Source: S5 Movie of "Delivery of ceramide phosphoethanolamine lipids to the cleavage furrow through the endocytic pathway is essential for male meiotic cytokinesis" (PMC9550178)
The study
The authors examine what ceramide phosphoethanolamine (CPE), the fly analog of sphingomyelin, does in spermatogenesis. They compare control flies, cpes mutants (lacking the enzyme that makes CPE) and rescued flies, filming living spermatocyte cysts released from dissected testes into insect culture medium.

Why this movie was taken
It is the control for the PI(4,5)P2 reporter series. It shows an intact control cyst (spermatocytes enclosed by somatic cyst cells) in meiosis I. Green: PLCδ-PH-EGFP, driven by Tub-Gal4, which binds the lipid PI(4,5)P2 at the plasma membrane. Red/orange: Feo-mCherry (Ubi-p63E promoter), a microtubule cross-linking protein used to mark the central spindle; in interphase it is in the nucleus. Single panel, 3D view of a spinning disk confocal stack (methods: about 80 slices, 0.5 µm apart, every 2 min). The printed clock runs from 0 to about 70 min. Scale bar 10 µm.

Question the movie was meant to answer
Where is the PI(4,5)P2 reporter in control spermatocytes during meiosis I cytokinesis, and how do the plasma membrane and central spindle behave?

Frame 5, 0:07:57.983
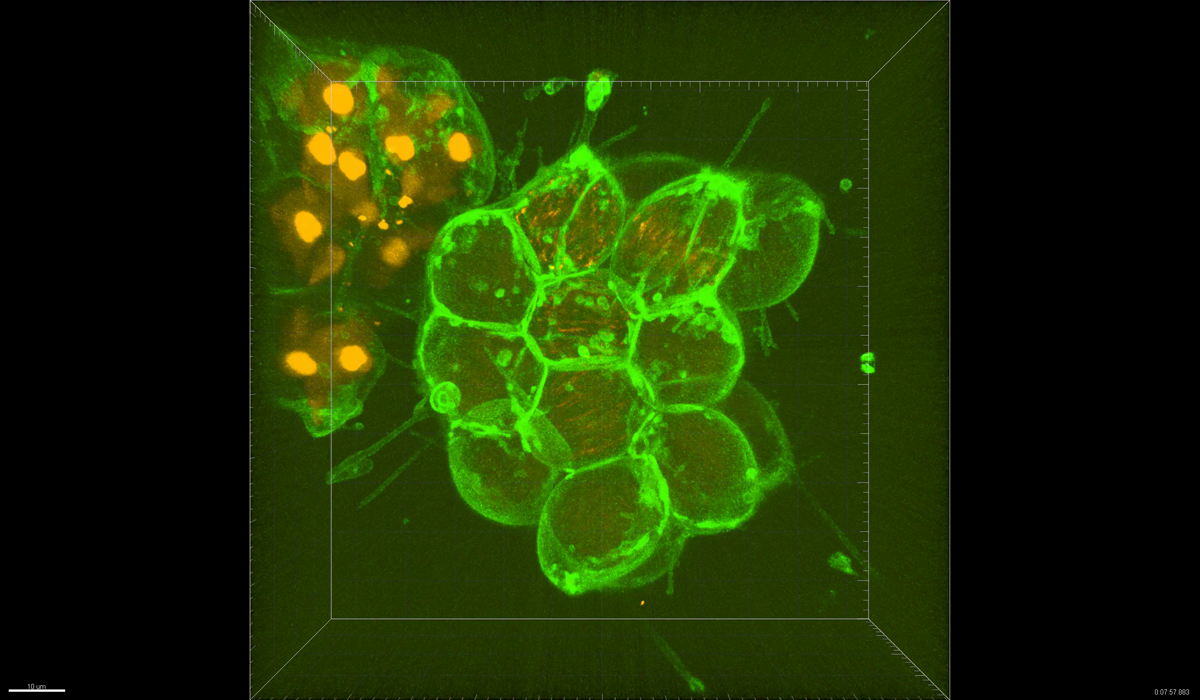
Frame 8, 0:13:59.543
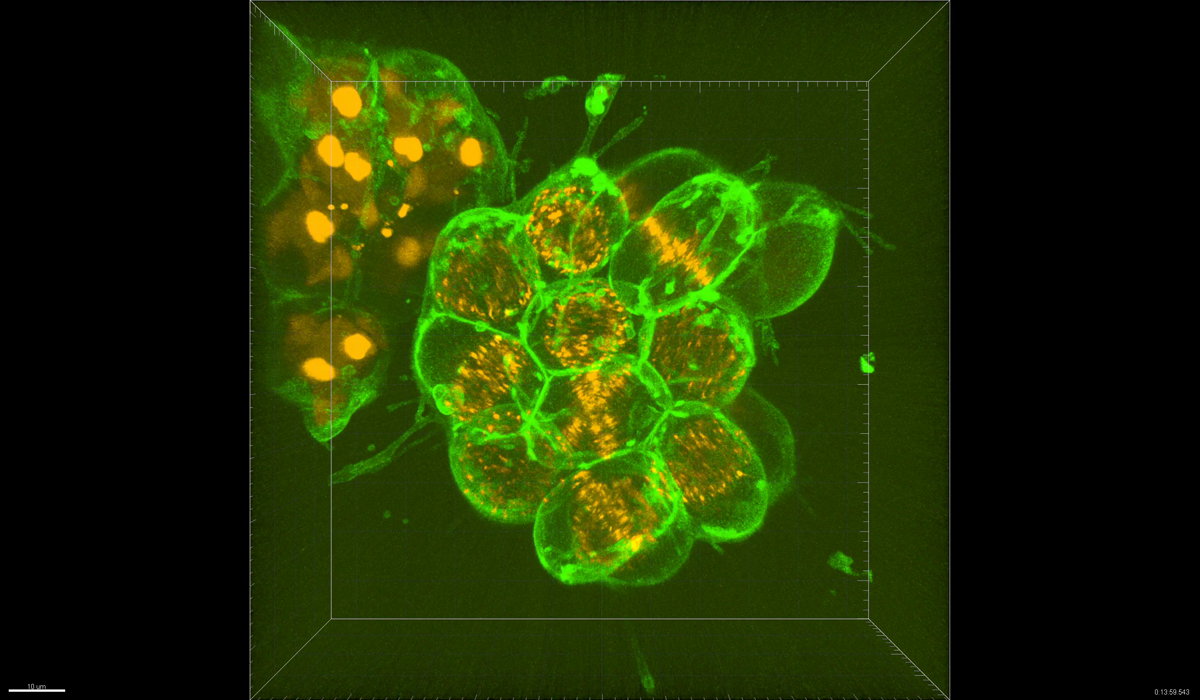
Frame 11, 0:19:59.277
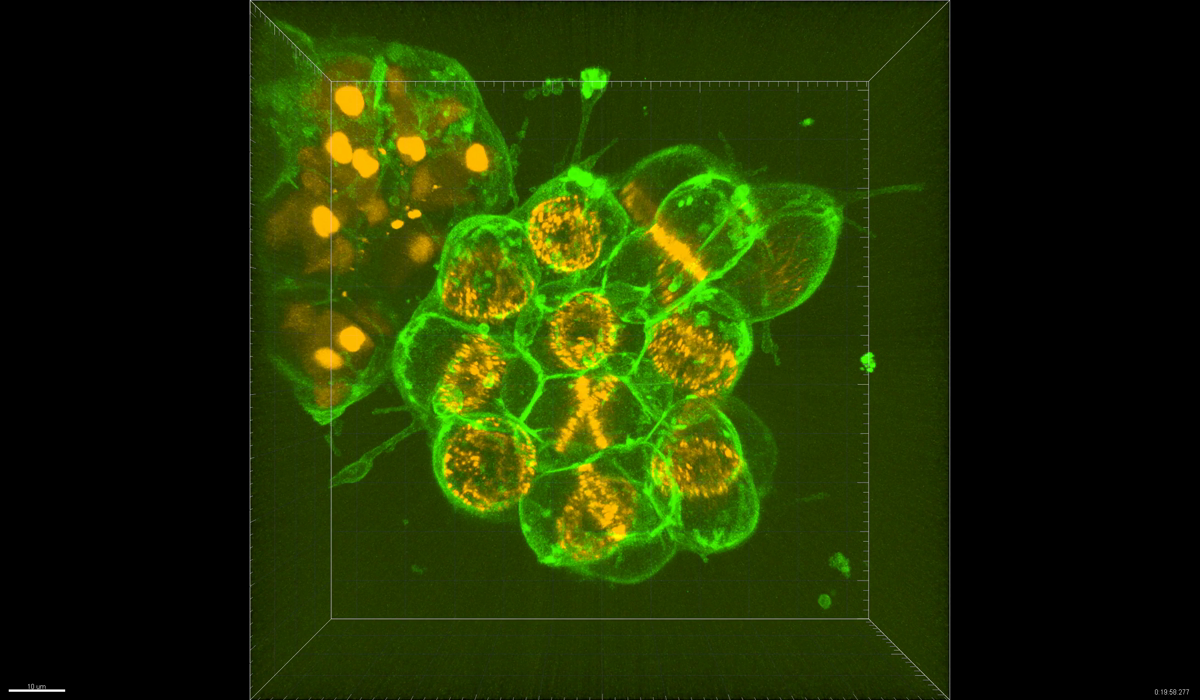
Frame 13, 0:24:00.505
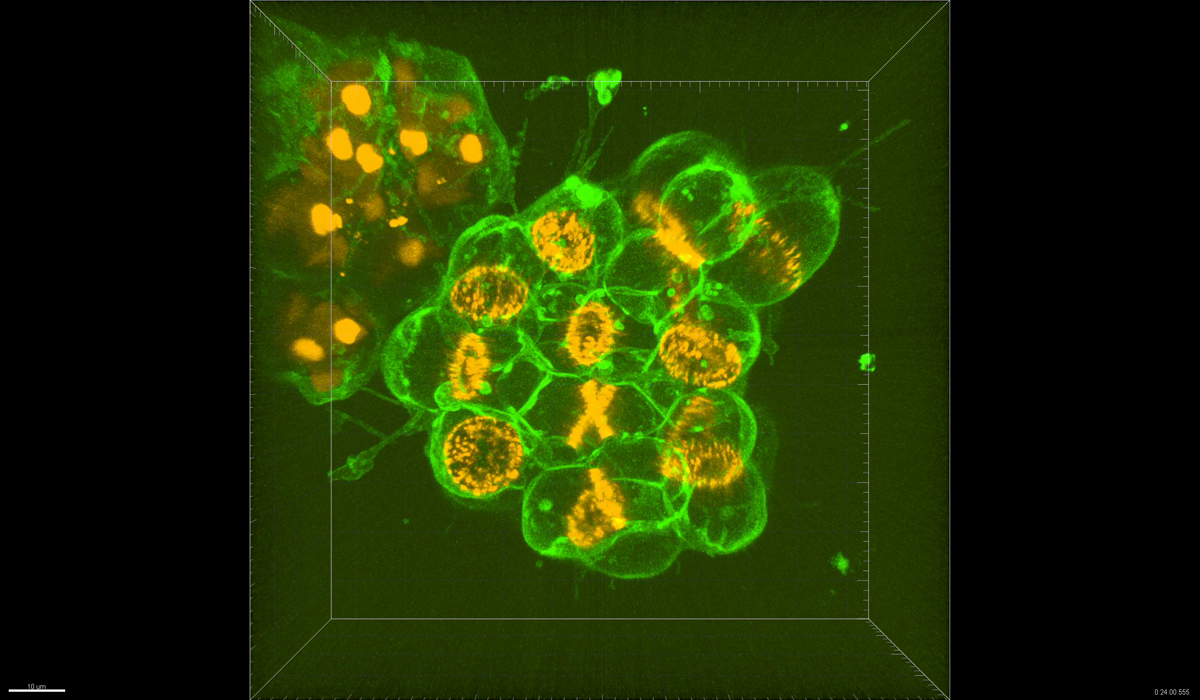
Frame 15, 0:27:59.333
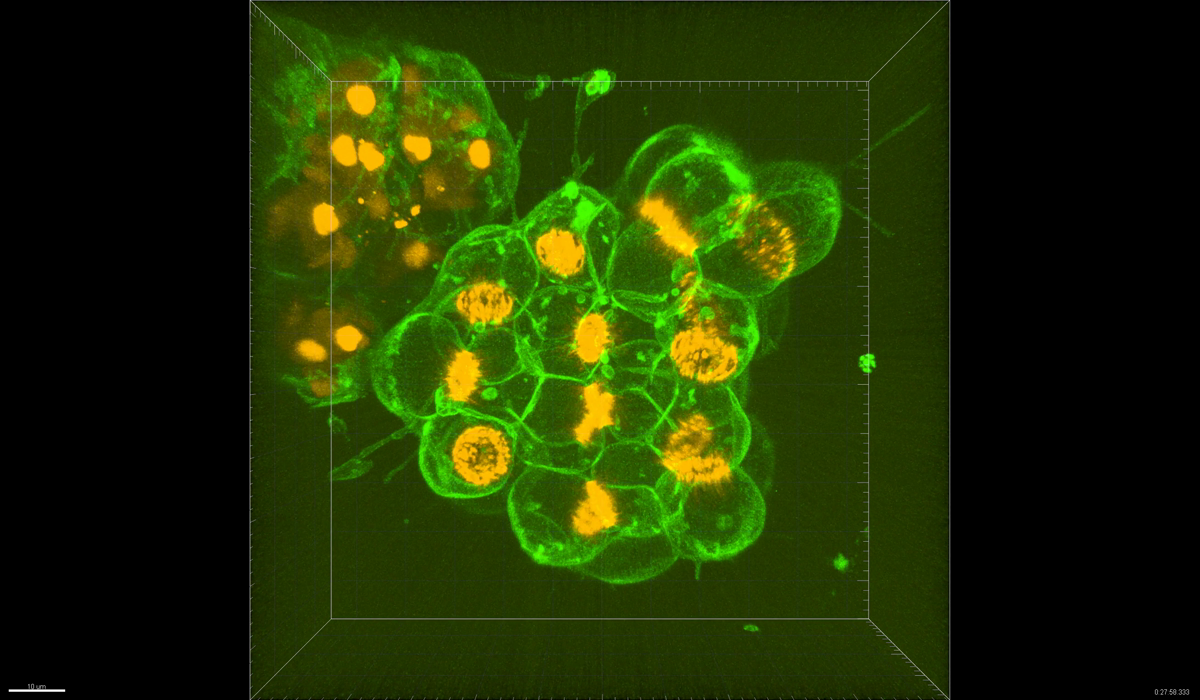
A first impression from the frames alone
Lag at anaphase onset is kept through to midzone disassembly, and touching cells are the most out of step. Seen: Feo fibres appear first in the upper and central sisters (frames 4-6). The far-right cell stays diffuse until about frame 11, although it appears to lie against the leader. It compacts its midzone last and loses it last, so a 12-14 min lag is neither closed nor widened. Established: sister spermatocytes are joined by ring canals and usually divide in near synchrony. Inference: the trigger is not shared simply by contact, and each cell then runs a timer of similar length. The order may follow the ring-canal tree rather than position.

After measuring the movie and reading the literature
Sister sperm cells keep their stagger while dividing
In the three fly cysts timed, linked sperm precursor cells built the central spindle up to about 14 minutes apart, and each took it down roughly 40 minutes later, so the late cells stayed late by about the same amount.

Two tests limit this finding. Without its one late cell this movie hardly separates a fixed interval from noise, and the cause cannot be tested, because no cell-cycle reporter, canal map or raw stack is available.

The sixteen spermatocytes of a fly cyst share cytoplasm through ring canals and are usually described as dividing in synchrony. The first reader saw a stagger that lasts. It is there. I separated Feo from green and timed 11 of 13 visible midzones. The upper-right leader assembled fibres at frame 4.5 and lost its midzone at 25.9; the far-right cell did so at 11.1 and 33.0. The lag was 13 min at the start and 14 min at the end. Over 11 cells the slope of loss on onset was 1.04 (r 0.90), with intervals of 43 +/- 2 min. Without the far-right cell, intervals (SD 0.96 frames) vary almost as much as onsets (1.06).

Other movies carry the weight. In control S2, 12 cells gave slope 1.09, r 0.95, and intervals far tighter than onsets; this held without the two extremes. In rescue S7, 9 cells gave slope 1.06, r 0.93, but it too leans on its laggard: without it the slope is 1.49, and without the two latest cells the SDs are similar. All 32 timed cells have intervals within about 4 min of their own cyst's mean, though the means differ (39-46 min). So lag is carried to the end in 3 of 3 cysts timed. A timer inside each cell is one inference; a graded cue acting equally on both ends is another.

The second half of the title fails. The most out-of-step pair looks adjacent here, but shuffling gives that 14-42% of the time, and neighbours are if anything more alike. In neither other timed movie is the extreme pair in contact. Onset sweeps across S2 (p 0.0016), but not significantly across S5 or S7.

The far-right cell probably belongs to this cyst: it divides in the same window while neighbouring cysts stay in interphase. In cpes mutant S3, by eye, laggards also exist and Feo leaves cells with open furrows, but one laggard loses it early.

The paper shows the stagger in its movies; the passages searched do not discuss it, and Fig 4C appears to align cells to their own start. Chaurasia and Lehner already reported 'almost synchronous' division with reproducible phase lengths. What is left as new is the cell-by-cell carry-over. Caveats: saturated, projected display data, 2 min sampling, hand-placed tracks, separable cells only.

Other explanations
1. FR belongs to another cyst (0.05). Against: it divides in the same window while neighbouring cysts keep Feo in interphase nuclei. Membership cannot be traced in a projection.
2. Depth, brightness or saturation makes FR look late (0.07). Against: onset scaled to its own rise; texture 4.4-4.5 through frame 9, 21.5 at frame 12; late ring shape; same lag at loss. Saturation could still shift a clearance by about a frame.
3. One shared signal ends all midzones together (0.02): predicts slope near 0; not seen in 3 of 3 cysts.
4. Order of onset set by position or a sweep (0.3, compatible with the main reading). Significant in 1 of 3 cysts: S2 plane R2 0.71, Mantel r 0.52, p 0.0016. Against: S5 Mantel p 0.06, and 0.29 without FR; S7 r -0.07, p 0.63.
5. Order follows the ring-canal tree (0.25): untestable here.
6. Feo loss requires furrow closure (0.1): in cpes S3, by eye, Feo goes while rings are open. Mutant spindles are abnormal, so this is weak evidence for controls.

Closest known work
PMC5957430 (Chaurasia and Lehner 2018; passages opened) is the nearest: live intact cysts, up to 16 spermatocytes 'almost synchronously' through meiosis I and II, similar dynamics within and between cysts, M I 58 +/- 6 min over 13 cysts. Same: imperfect synchrony and reproducible durations. Left as new: cell-by-cell pairing of start and end times, showing lag carried to midzone loss in 3 cysts. I read passages, not the full paper or its movie.
PMC8870657 (review; passages opened): cysts divide 'in synchrony'; ring canals suggested to promote it; Feo marks the anaphase central spindle. No cell-by-cell timing in the passages read.
PMC9949678 (passages opened): male fusome topology varies; cites older claims of asynchronous spermatogonial mitoses. Not meiosis timing.
PMC8933001 (abstract only): mitotic wave in fly sensory precursors; different tissue.

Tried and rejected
Bright-area compaction time was inconsistent (slopes from -1.23 to 0.84) because rings tilt and overlap; dropped, so compaction order is by eye. Automatic onsets of MR2 (about 5.0, contaminated by the leader) and BR2 were left out of the slope; with visual onsets for both, the neighbour test stays non-significant (p 0.18). Neighbour-contact effect not supported. Tracks were hand-anchored and interpolated, and only separable cells were used, so hidden cells could differ. S2 clearance may be affected by the green ring over the Feo core; S5 Feo clearance could be shifted by bleaching, which was not corrected.

